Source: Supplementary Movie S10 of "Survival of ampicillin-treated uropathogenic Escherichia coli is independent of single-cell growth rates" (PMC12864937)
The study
The authors grow a clinical isolate of uropathogenic Escherichia coli (strain CFT073) in a microfluidic device, follow single cells by time-lapse microscopy before, during and after exposure to ampicillin, and ask how growth before the drug relates to each cell's fate.

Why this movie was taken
It is one of a set of example movies following chosen cells in different media; here the medium is M9 minimal medium with glucose (label "M9"). Cells carry a plasmid expressing YFP (green), merged with phase contrast (grey); the authors use loss of YFP fluorescence as their sign of cell lysis. The large outer circle is an SU-8 microchamber patterned on the coverslip; the small inner circle is an SU-8 pillar supporting the overlying membrane. Medium flows constantly. Ampicillin (50 µg/ml, marked "AMP") is in the flow from 03:05 to 08:05, then washed out. One image every 5 min for about 19 h; printed clock in hours and minutes. The white arrow marks a cell the authors chose to follow. Scale bar 5 µm.

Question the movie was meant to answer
How does the marked cell behave before ampicillin, and what becomes of it and its neighbours during and after exposure?

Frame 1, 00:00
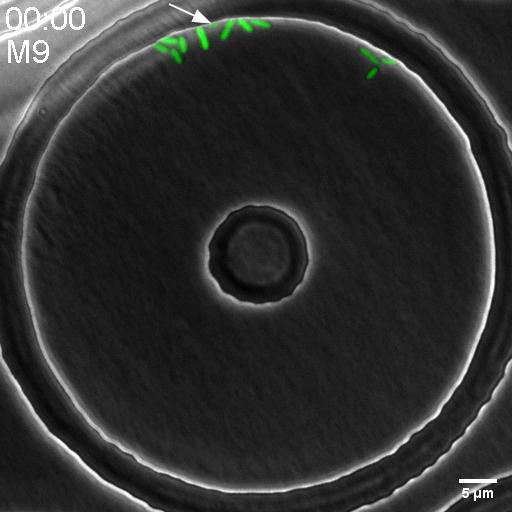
These uropathogenic *E. coli* are in drug-free M9 with glucose, where each must make its own amino acids and nucleotides, so growth is usually slower than in rich medium. A rod lengthens by cutting its peptidoglycan and inserting new strands, which penicillin-binding proteins crosslink; it then builds a septum and divides. The wall holds in turgor pressure. Ampicillin will acylate those enzymes from 03:05 to 08:05, and work in other *E. coli* shows that wall cutting and futile synthesis then continue until the envelope fails. Killing therefore usually tracks growth rate, which is why each cell's history before the drug matters: a slow or non-growing cell might survive, though growing cells may also survive by other routes; in another *E. coli* strain most ampicillin survivors from exponential culture had been growing (PMC12074638).

About a dozen cells sit in two small groups against the chamber wall, leaving most of the space empty for growth. Most are short rods of roughly 2–3 µm, with no filaments or bulges. The marked cell differs: pressed against the wall between two bright rods, it is only about 1.4 µm long and much fainter in YFP. Small size and weak expression would fit a cell that has not resumed growth, though plasmid copy number could also explain the dimness. A single frame cannot reveal whether it is growing.

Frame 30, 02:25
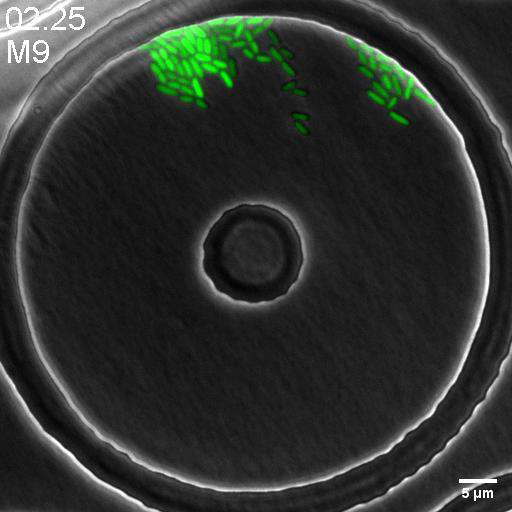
The population is growing exponentially before the drug arrives, but the marked cell is not taking part. About a dozen cells have become roughly 80 to 90 in 145 minutes and the area filled by YFP doubles about every 57 minutes, so M9 glucose supports most cells well. Rods stay short and smooth as their number rises, showing that elongation and septation keep pace. Daughters push one another inward from the wall as a mostly single layer.

The marked cell stays at the wall, faint and about 1.4 µm long, through at least 02:00, while the rods on either side lengthen and divide repeatedly. Growth arrest or a very long lag is the simplest reading: it has the same glucose as its neighbours. By 02:25 they press so closely around it that its outline is uncertain.

Dimness alone does not mean arrest. Two dim cells isolated by 01:35 lengthen and become four short ones by 02:25, so low YFP there is compatible with growth and probably reflects lower plasmid copy number or expression passed to daughters. The packed group looks brighter partly because neighbours' light adds together.

Most cells will therefore meet ampicillin while actively building wall; the marked cell probably will not.

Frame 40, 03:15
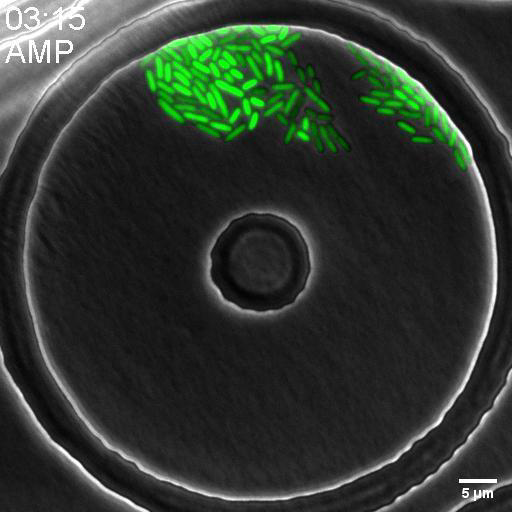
The population enters ampicillin still growing and intact. Over these 50 minutes it rises from 80–90 cells to perhaps 130–150, and its YFP-filled area nearly doubles, in line with the earlier doubling time. Ten minutes after the switch, every cell that can be made out keeps its YFP, and none shows a bulge or a filament. This lag is expected: the drug must reach the chamber, cross outer-membrane porins and acylate penicillin-binding proteins, and in other *E. coli* lysis comes only after continued growth and wall cutting weaken the sacculus. Some rods at the inward edge are about 3–4 µm long, but that still fits ordinary pre-division length.

Between 02:50 and 02:55 several cells move in among the dim ones faster than division could supply them. One is a bright rod, which then divides into a pair by 03:05. Flow or pushing from the expanding group probably moved them there.

The marked cell is hard to outline among its neighbours, but a faint short patch stays wedged at its original place on the wall, between the slanting bright rods and the rods lying along the wall. It probably has still not grown or divided as the drug arrives.

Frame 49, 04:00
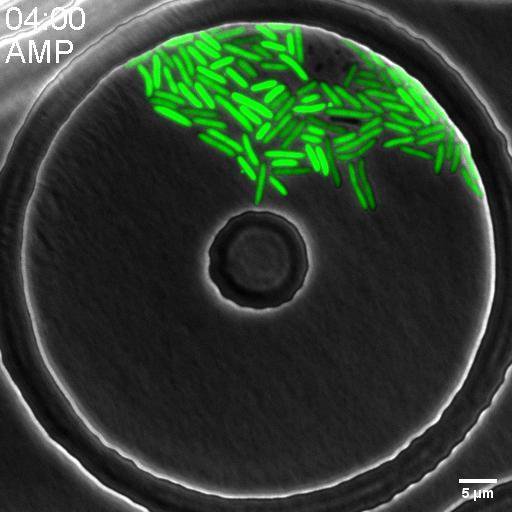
Ampicillin is now separating growth from division: cells keep elongating, but septation largely stalls. The YFP-filled area grows about 1.7-fold between 03:15 and 04:00, close to the pace before the drug, while cell number stops rising after about 03:30. Median length goes from about 2.3 to 4 µm, with some cells near 6 µm, so lengthening, looser packing and cell movement, not new daughters, join the two groups. The drug probably disables PBP3 at the septum before side-wall growth stops.

The first envelopes are failing about 50 minutes after the switch. Dark fragments appear between the wall groups from about 03:40, and a long dim rod that holds YFP at 03:50 turns dark in place by 03:55, which marks it as lysed. Tiny YFP-bright spots beside a few rods are probably membrane blebs pushed through wall gaps. Most cells, including dim ones, still retain YFP.

As the crowd loosens, what is very probably the marked cell becomes visible again at its place on the wall: about 1.4 µm until 03:50, but about 1.7 µm at 04:00. It seems to be starting to lengthen with ampicillin present.

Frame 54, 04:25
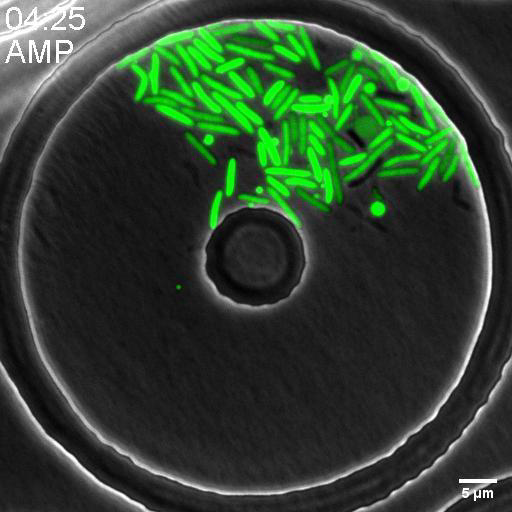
Lysis is now clearly spreading, about 80 minutes after the switch to ampicillin, as weakened walls give way under turgor pressure. The cells fail in two ways. Some burst outright: one of the dim pair near the pillar holds YFP at 04:20 but leaves only faint debris by 04:25, and a rod in the packed group turns dark over the same five minutes. In others, cytoplasm probably squeezes through a wall gap inside intact membrane. The pair's other member is replaced by 04:15 by a bright sphere beside a dark remnant, and another cell has spread into a dim disc about 3 µm wide. Both last to 04:25, so retained YFP here means a sealed membrane, not a sound wall.

Many rods remain intact at about 4–6 µm, though some are bulging or kinked, perhaps at blocked septa. Timing thus varies between neighbours sharing the same flow. The faint wall cell that is probably the marked one has reached only about 2 µm and is smooth, so it is lengthening but far behind its neighbours, and has had less time to damage its wall.

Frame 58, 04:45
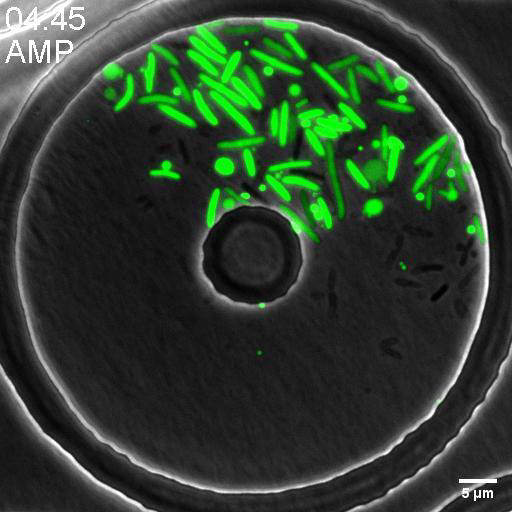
Wall failure is now spreading through the population: the number of YFP-retaining cells drops from roughly 90 to about 60 in 20 minutes, with losses throughout the group. Some intact cells may have been swept away, but dark rods appearing in place show that lysis causes much of the fall. These corpses keep their rod shape, so the sacculus probably tears locally and lets soluble YFP escape. Some then fade to pale ghosts, probably as denser contents leak, and loose ghosts collect beside the wall away from the living cells, probably carried there by flow.

Conversion to spheres can be as abrupt as bursting. A bright rod near the pillar is intact at 04:35 and is replaced by a large sphere by 04:40. Once formed, these bodies can outlast bursting neighbours: the earlier sphere and dim disc still hold YFP, though the sphere is now irregular.

Bright and dim rods, many 5–7 µm long, both persist, so YFP level alone does not predict fate. The probable marked cell, now exposed along the wall as neighbours drop away, is a smooth dim rod a little over 2 µm long.

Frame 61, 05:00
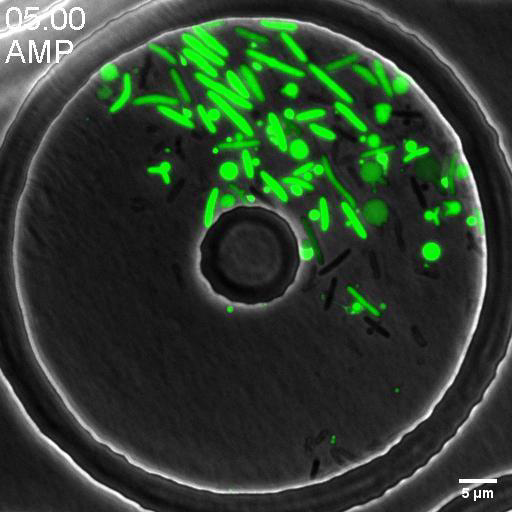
Wall failure continues, but more of the surviving cells now carry cytoplasm outside the rod shape. Many rods have a round, YFP-filled bulge on one side, often near mid-length, where ampicillin probably leaves a defective septum. The isolated cell near the pillar bends around its central bulge into a three-lobed form, and a bright rod about 5.5 µm long at the outer edge of the group pushes out a sphere by 04:55 yet keeps its length.

These bodies are not stable endpoints. The bright, irregular sphere beyond the pillar becomes a larger, dimmer disc, about 3.4 µm wide, by 04:50, then holds until 05:00. Water entry probably dilutes its YFP as it swells or flattens, though some leakage is possible. Another dim disc, near the wall, fades between 04:55 and 05:00, suggesting slow leakage, so retained YFP does not guarantee a fully sealed membrane.

Other rods still go dark within five minutes, and flow carries their ghosts to the far wall. A tightly packed group of bright rods remains largely intact, showing delay but not yet survival. The probable marked cell is still smooth and has lengthened to about 2.5 µm.

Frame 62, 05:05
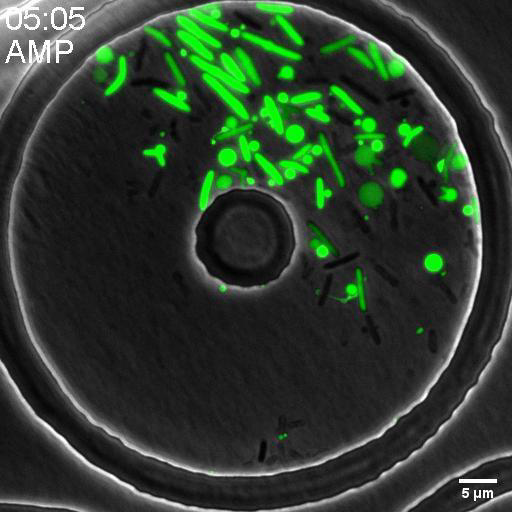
After two hours of ampicillin, cells are failing by both routes, and bulging is not a required step before lysis. Several rods lose their YFP in these five minutes. Two long rods, one beyond the packed group and one near the chamber wall, showed no obvious bulge at 05:00 but are now dark corpses, so their walls probably tore suddenly under turgor pressure. A bulge could still have formed and burst between frames; in other *E. coli* bulges form within seconds and swell over minutes (PMC8372035). A rod near the pillar that already had a small bulge is replaced by a dark one, so bulging can also end in lysis.

Two other rods push out new YFP-filled bulges, one near mid-length and one nearer a pole. Wall gaps therefore probably open along the side wall as well as at septa. Several bulged rods and dim discs still hold YFP, while the palest disc near the wall fades further. The tightly packed rods remain mostly intact. The probable marked cell stays intact against the wall, with a bulged neighbour pressed beside it.

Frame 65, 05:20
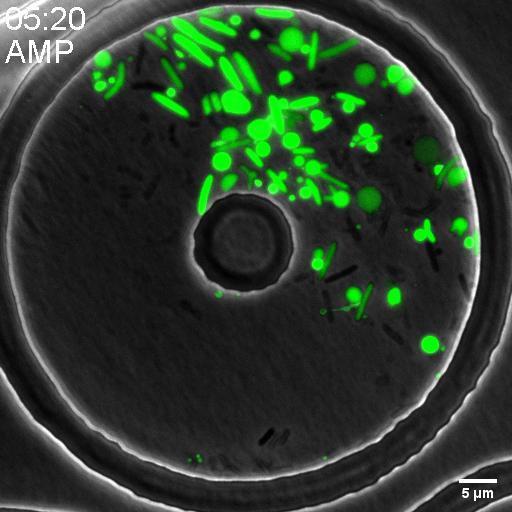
Ampicillin now breaches the tightly packed rods, mostly by releasing cytoplasm from the rod-shaped wall rather than by outright bursting. The two long rods at the group's inward end are intact at 05:15, but by 05:20 two bright, rounded bodies about 3–4 µm wide occupy that area. Beside one lie new YFP-filled bars only about 2 µm long, probably pieces of the broken rods whose membranes resealed. A long rod beyond the group is likewise replaced by a sphere. Their earlier persistence was therefore delay, not resistance. These late transitions suggest hidden wall damage reaching a threshold, after which turgor drives rapid extrusion.

Other cells empty more gradually: the curved rod by the wall dims over 15 minutes while bright round bodies appear beside it, so YFP probably moves out with the cytoplasm.

Spheres fare unequally. A dim disc inside the group vanishes after 05:15, through lysis or washing away, whereas the palest disc near the wall persists, so its leakage is not running quickly to completion. The three-lobed cell is gone by 05:10, cause unclear. Several rods remain unbulged, including the probable marked cell, now about 3 µm long.

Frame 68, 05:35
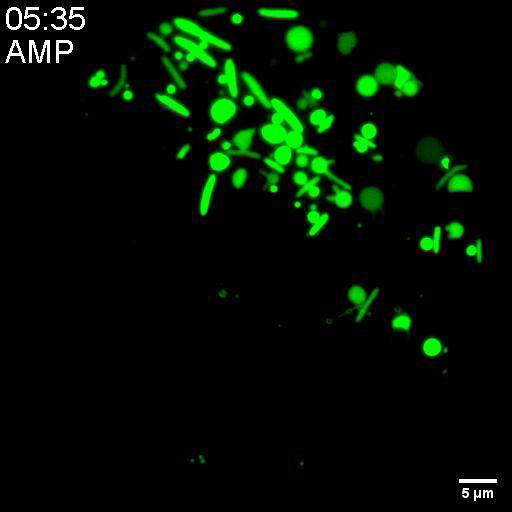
Wall failure keeps claiming rods, but many released bodies now settle into longer-lasting forms. Beyond the packed group, a rod already bearing a bulge at 05:20 is gone by 05:25, with a dark rod near its place. Its unbulged neighbour follows by 05:30, leaving a dark rod and a small YFP-filled sphere, so one failing cell probably loses most of its contents while some membrane reseals around the rest. The bright rod at the group's edge has by 05:25 parted from the sphere it extruded; it then shortens from about 5.8 to 5.1 µm by 05:35, as if cytoplasm were being lost or drawn back from a damaged pole.

The largest extruded body, oblong until 05:25, is nearly round by 05:30, as expected when membrane tension and turgor shape cytoplasm no longer held by a rigid wall. The palest disc still holds its YFP, while a sphere and its attached rod remnant beside the pillar vanish between 05:25 and 05:30, by lysis or washing away.

Several long rods, including one touching the chamber wall, remain unbulged: delay so far, not proven survival. The probable marked cell, along the wall near it, is smooth and nearly 4 µm long, so it is still growing in ampicillin. Phase contrast is missing at 05:35, so new corpses cannot be seen.

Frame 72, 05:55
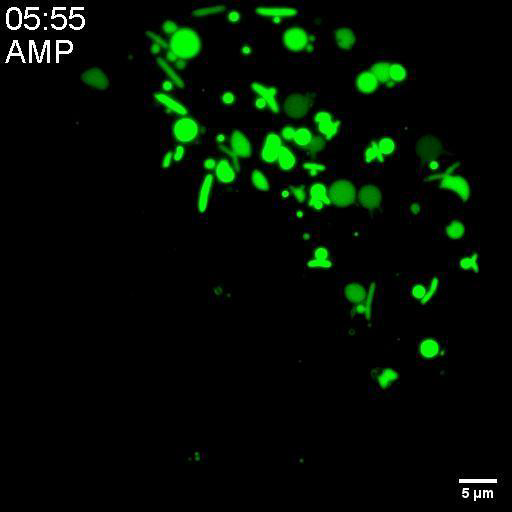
Ampicillin keeps claiming rods that had held out. The two long rods still seen at 05:40 at the wall-side end of the packed group give way by 05:45 to one bright sphere about 4 µm wide. Its size suggests that much of the longer cell's cytoplasm escaped the wall intact, while the second cell's fate is unclear. Another long rod lasts until 05:50, then vanishes beside a remaining sphere, and a neighbour grows a side bulge.

Released bodies also keep changing. A sphere with a rod tail at 05:40 becomes irregular, then by 05:50 a dimmer disc about 3.5 µm wide that holds. This supports water entry or flattening diluting its YFP, though some may leak.

One inward rod stays unbulged, while the bright wall-touching rod may be budding. The two YFP-filled pieces about 2 µm long, which appeared as long rods broke up at 05:20, persist without growing. The bright rod at the group's edge now has a faint, ragged fringe at one pole, a further sign of damage.

The probable marked cell lengthens steadily along the wall to about 4.6 µm with no bulge, so its early arrest has given way to growth while the drug is still present. Without phase contrast, lysis cannot be separated from washing away.

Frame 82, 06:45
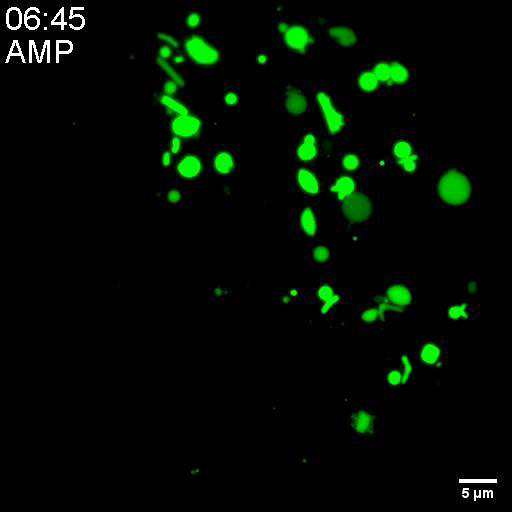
The cell that is very probably the marked one now fails. Its dim rod reaches almost 5 µm by 06:10, pushes out a round YFP-filled bulge near mid-length at 06:15, and by 06:20 neither rod nor bulge holds YFP: extrusion followed within minutes by lysis, just over three hours into ampicillin. It had not grown before the drug and lengthened only in its presence, so resuming wall growth while crosslinking was blocked probably killed it. Washing away is less likely, because nearby bodies stay in place.

Other long rods also give way. The smooth inward rod is gone by 06:35. The brighter wall-touching rod dims by 06:40 and is gone by 06:45. These too were delayed rather than resistant. A bright rod and a dim one, each roughly 4–4.5 µm, persist at the group's outer edge, the bright one with a ragged pole.

Released bodies keep changing: a crescent rounds into a disc about 4 µm wide between 06:25 and 06:30, as expected once rigid wall no longer constrains membrane. Another body widens and dims into a disc, then vanishes after 06:40, and the palest disc disappears too. One irregular body instead lengthens to 5–6 µm, by deformation or perhaps residual growth. The two 2 µm pieces do not grow.

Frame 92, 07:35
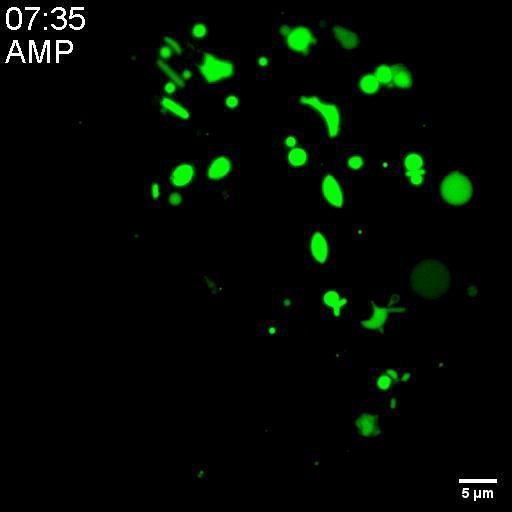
Cells that have lost their rod shape keep failing or deforming, while a few rods barely change. A bright rod and a dim one, each about 4–4.5 µm, keep their YFP and length throughout. The bright one has already extruded a sphere and shortened, so it is probably damaged rather than simply dormant; the dim one shows no visible defect. By 06:55 a large sphere at the group's edge vanishes together with one of the two 2 µm pieces beside it; the other piece drifts without obvious growth.

A bent rod beyond the pillar separates into short YFP-filled pieces between 06:55 and 07:10, probably by resealing at damaged sites, although delayed division is possible. A lobed body similarly pulls apart into two spheres. Another body becomes oblong, then rounds up again, showing how freely membrane deforms without an intact wall. The elongated irregular body bends and reaches about 7 µm; growth or stretching could explain this.

Several discs and spheres vanish, one after visibly dimming, consistent with leakage; others may have washed away. A pale disc about 5 µm wide appears beyond the pillar by 07:10, probably a body that swelled or spread there.

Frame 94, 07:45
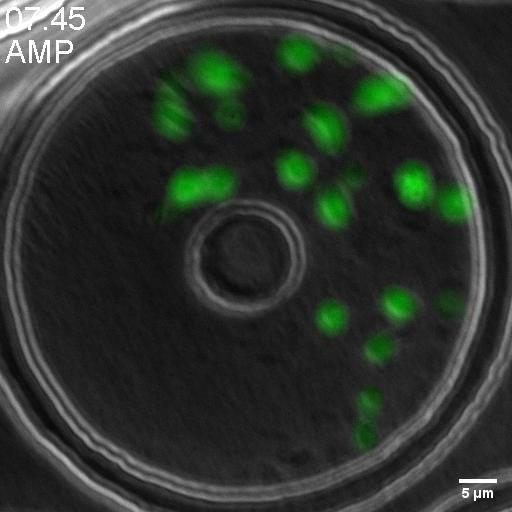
Ampicillin is still destabilizing damaged cells, while the most persistent rods hold their shape. By 07:40 a bright sphere about 1.7 µm wide at the wall-side edge of the cluster is replaced by a dim disc about twice as wide. Water entry with dilution of YFP is the likely cause, although leakage or flattening could contribute. Beside it, a short rod and its neighbouring sphere give way to a faint, irregular remnant, suggesting membrane rupture and loss of cytoplasm. The adjacent angular body becomes more elongated and lobed, as expected of membrane poorly supported by the wall.

The bright and dim 4 µm rods, the remaining 2 µm piece and the large pale disc all persist to 07:40. One spindle-shaped body moves several micrometres relative to its neighbours and turns, so it has probably detached into the flow; disappearance alone therefore cannot prove lysis.

Defocus at 07:45 enlarges the bright bodies and hides faint ones, so apparent rounding, swelling or loss there is not evidence of new events.

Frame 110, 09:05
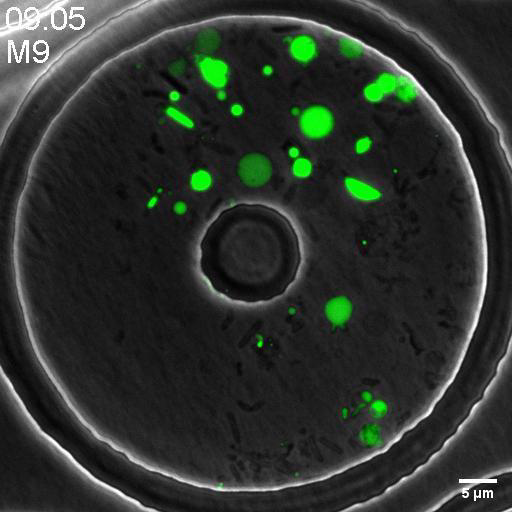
Removing ampicillin at 08:05 does not stop the deaths, because walls already broken cannot quickly be rebuilt, and some drug may stay bound to penicillin-binding proteins. The dim 4 µm rod, unchanged for over two hours, fades at 08:15 and is a dark rod in the same place by 08:20: lysis in place, 10–15 minutes after washout, without a visible bulge. Its persistence was delay.

Released bodies keep failing too. A lobed sphere leaves a dark round ghost between 08:05 and 08:10, good evidence for lysis in place. The large wall sphere widens and dims at 08:45, then is gone by 08:50, so swelling probably ended in rupture. Two others become dimmer discs, one after 08:20 and one after 08:50, consistent with swelling or flattening. A crescent becomes a bright sphere by 08:30, then widens to about 4.5 µm, while a spindle lengthens to more than 5 µm. Water entry or deformation could explain both, though residual growth is possible.

The bright rod survives at about 4.5 µm without growth an hour after washout, roughly one earlier doubling time. Its ragged pole and earlier bulge make damage likelier than simple dormancy. No cell visibly resumes division.

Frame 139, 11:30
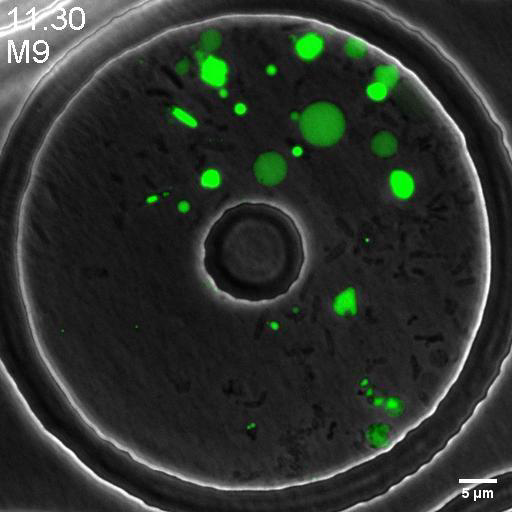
More than three hours after washout, no cell has visibly resumed growth and division, while membrane-bound bodies continue to swell, deform or fail. The bright rod stays at 4–4.5 µm, slightly shorter if anything, so it is probably irreversibly damaged, though dormancy is not excluded; retained YFP alone does not make it a survivor.

The largest sphere widens from about 4.5 to 6 µm by 10:20, dims as it does so, and then holds, probably through water entry or flattening until tension balances. The irregular body beside it gives way by 11:30 to a pale disc. The spindle rounds up by 10:20 but is oval again by 11:05, so its earlier lengthening was probably deformation rather than growth.

Dimming is not always a one-way leak: a sphere beyond the pillar fades and spreads by 10:20, becomes angular with a dark centre by about 10:50, then contracts into a small bright wedge by 11:30 that holds most of its earlier YFP, so its contents reconcentrated rather than escaped. A wall body spreads into a faint smear by 10:20, and a sphere near the pillar vanishes after 10:55, by lysis or washing away.

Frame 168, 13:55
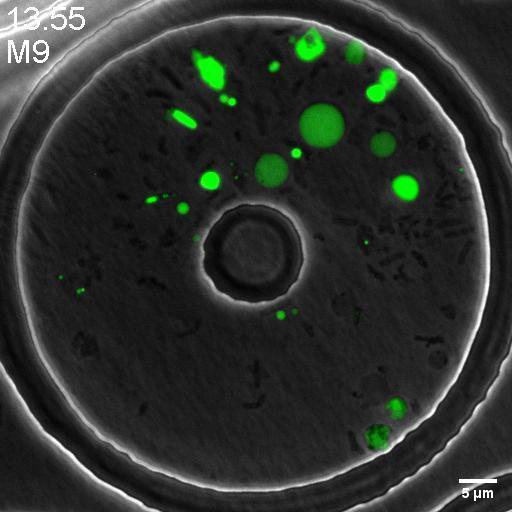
Nearly six hours after ampicillin washout, still no cell visibly regrows, and the remaining bodies lose or rearrange their contents. The bright rod keeps its 4–4.5 µm length over what was more than two earlier doubling times, so any recovery lag is long; its earlier bulge and shortening favour irreversible damage over dormancy. The largest sphere holds at about 6 µm with steady YFP, showing that a membrane can retain cytoplasm for hours without supporting proliferation.

Other bodies change slowly. A bright sphere at the wall develops a YFP-free centre from about 12:20 that becomes a clear hollow, probably a fluid-filled vacuole or infolded membrane. A pale disc beside the wall contracts and brightens, which favours concentration of its contents over leakage, while the oval former spindle becomes slightly rounder by 13:55.

The angular body beyond the pillar persists to 13:05 but is gone by 13:30; a faint ghost nearby suggests lysis, though washing away remains possible. Several small bodies also disappear.

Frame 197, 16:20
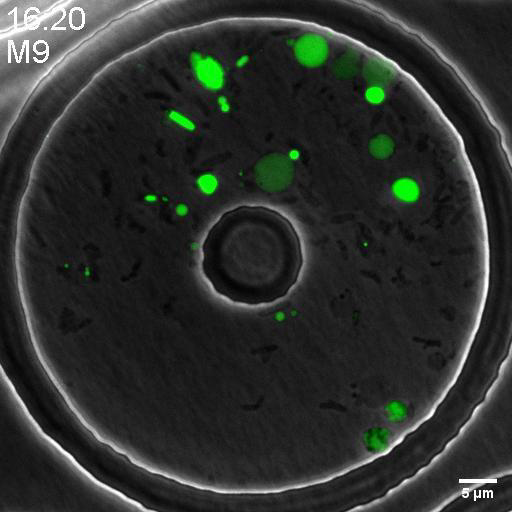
More than eight hours after washout, there is still no visible regrowth, and the remaining wall-damaged bodies swell or fail in sudden steps separated by long quiet periods. The largest sphere, about 6 µm wide, is gone by 14:05, through lysis or washing away, so its hours of steady YFP were only temporary stability.

The disc beside the pillar holds at about 4.4 µm until 15:35, then widens to about 5.3 µm and dims by 15:45. Water entry or flattening would dilute its YFP, perhaps with some leakage. One of the paired bodies at the wall likewise spreads into a pale disc by 14:20, and the disc that had contracted and brightened there expands and fades after 15:55. The hollow sphere fills in and rounds to about 4.5 µm by 14:20, probably as an infolded membrane opens out or a vacuole collapses, then itself widens to about 5 µm and dims by 15:35.

The bright rod stays at 4–4.5 µm and never divides; damage remains likelier than dormancy.

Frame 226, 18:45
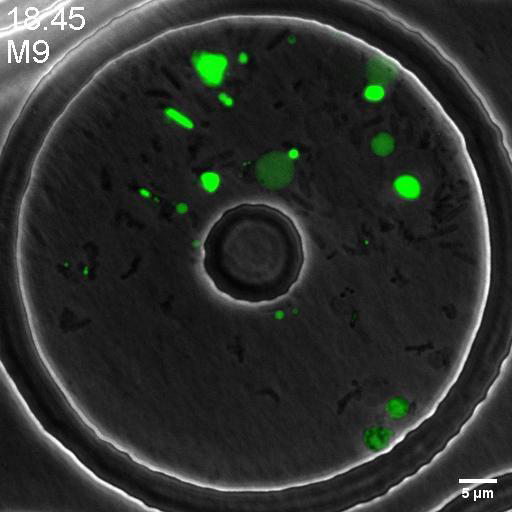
More than ten and a half hours after washout, no cell inside the chamber visibly resumes growth or division, and the wall-damaged bodies still change shape or disappear. The formerly hollow sphere at the wall persists to 16:45 but is gone by 16:55, through lysis or washing away. Its pale neighbour contracts and brightens into an oval by 16:45, which argues that its earlier fading was largely reversible spreading rather than YFP loss. It holds until 18:00, then leaves only a faint smear by 18:15 and nothing clear by 18:45, consistent with final membrane failure.

The large irregular body near the wall, about 5.8 by 3.5 µm until 17:00, draws into a broader, angular form about 5 by 4 µm by 18:25, probably as poorly supported membrane deforms. The former spindle, by contrast, keeps its oval shape at about 4.1 by 3.4 µm. The large pillar-side disc keeps its size and YFP, so retention still does not mean recovery.

The bright rod stays at 4–4.5 µm, apart from small measurement differences, and never visibly divides, as expected of an irreversibly damaged cell, though a dormant one would look the same.

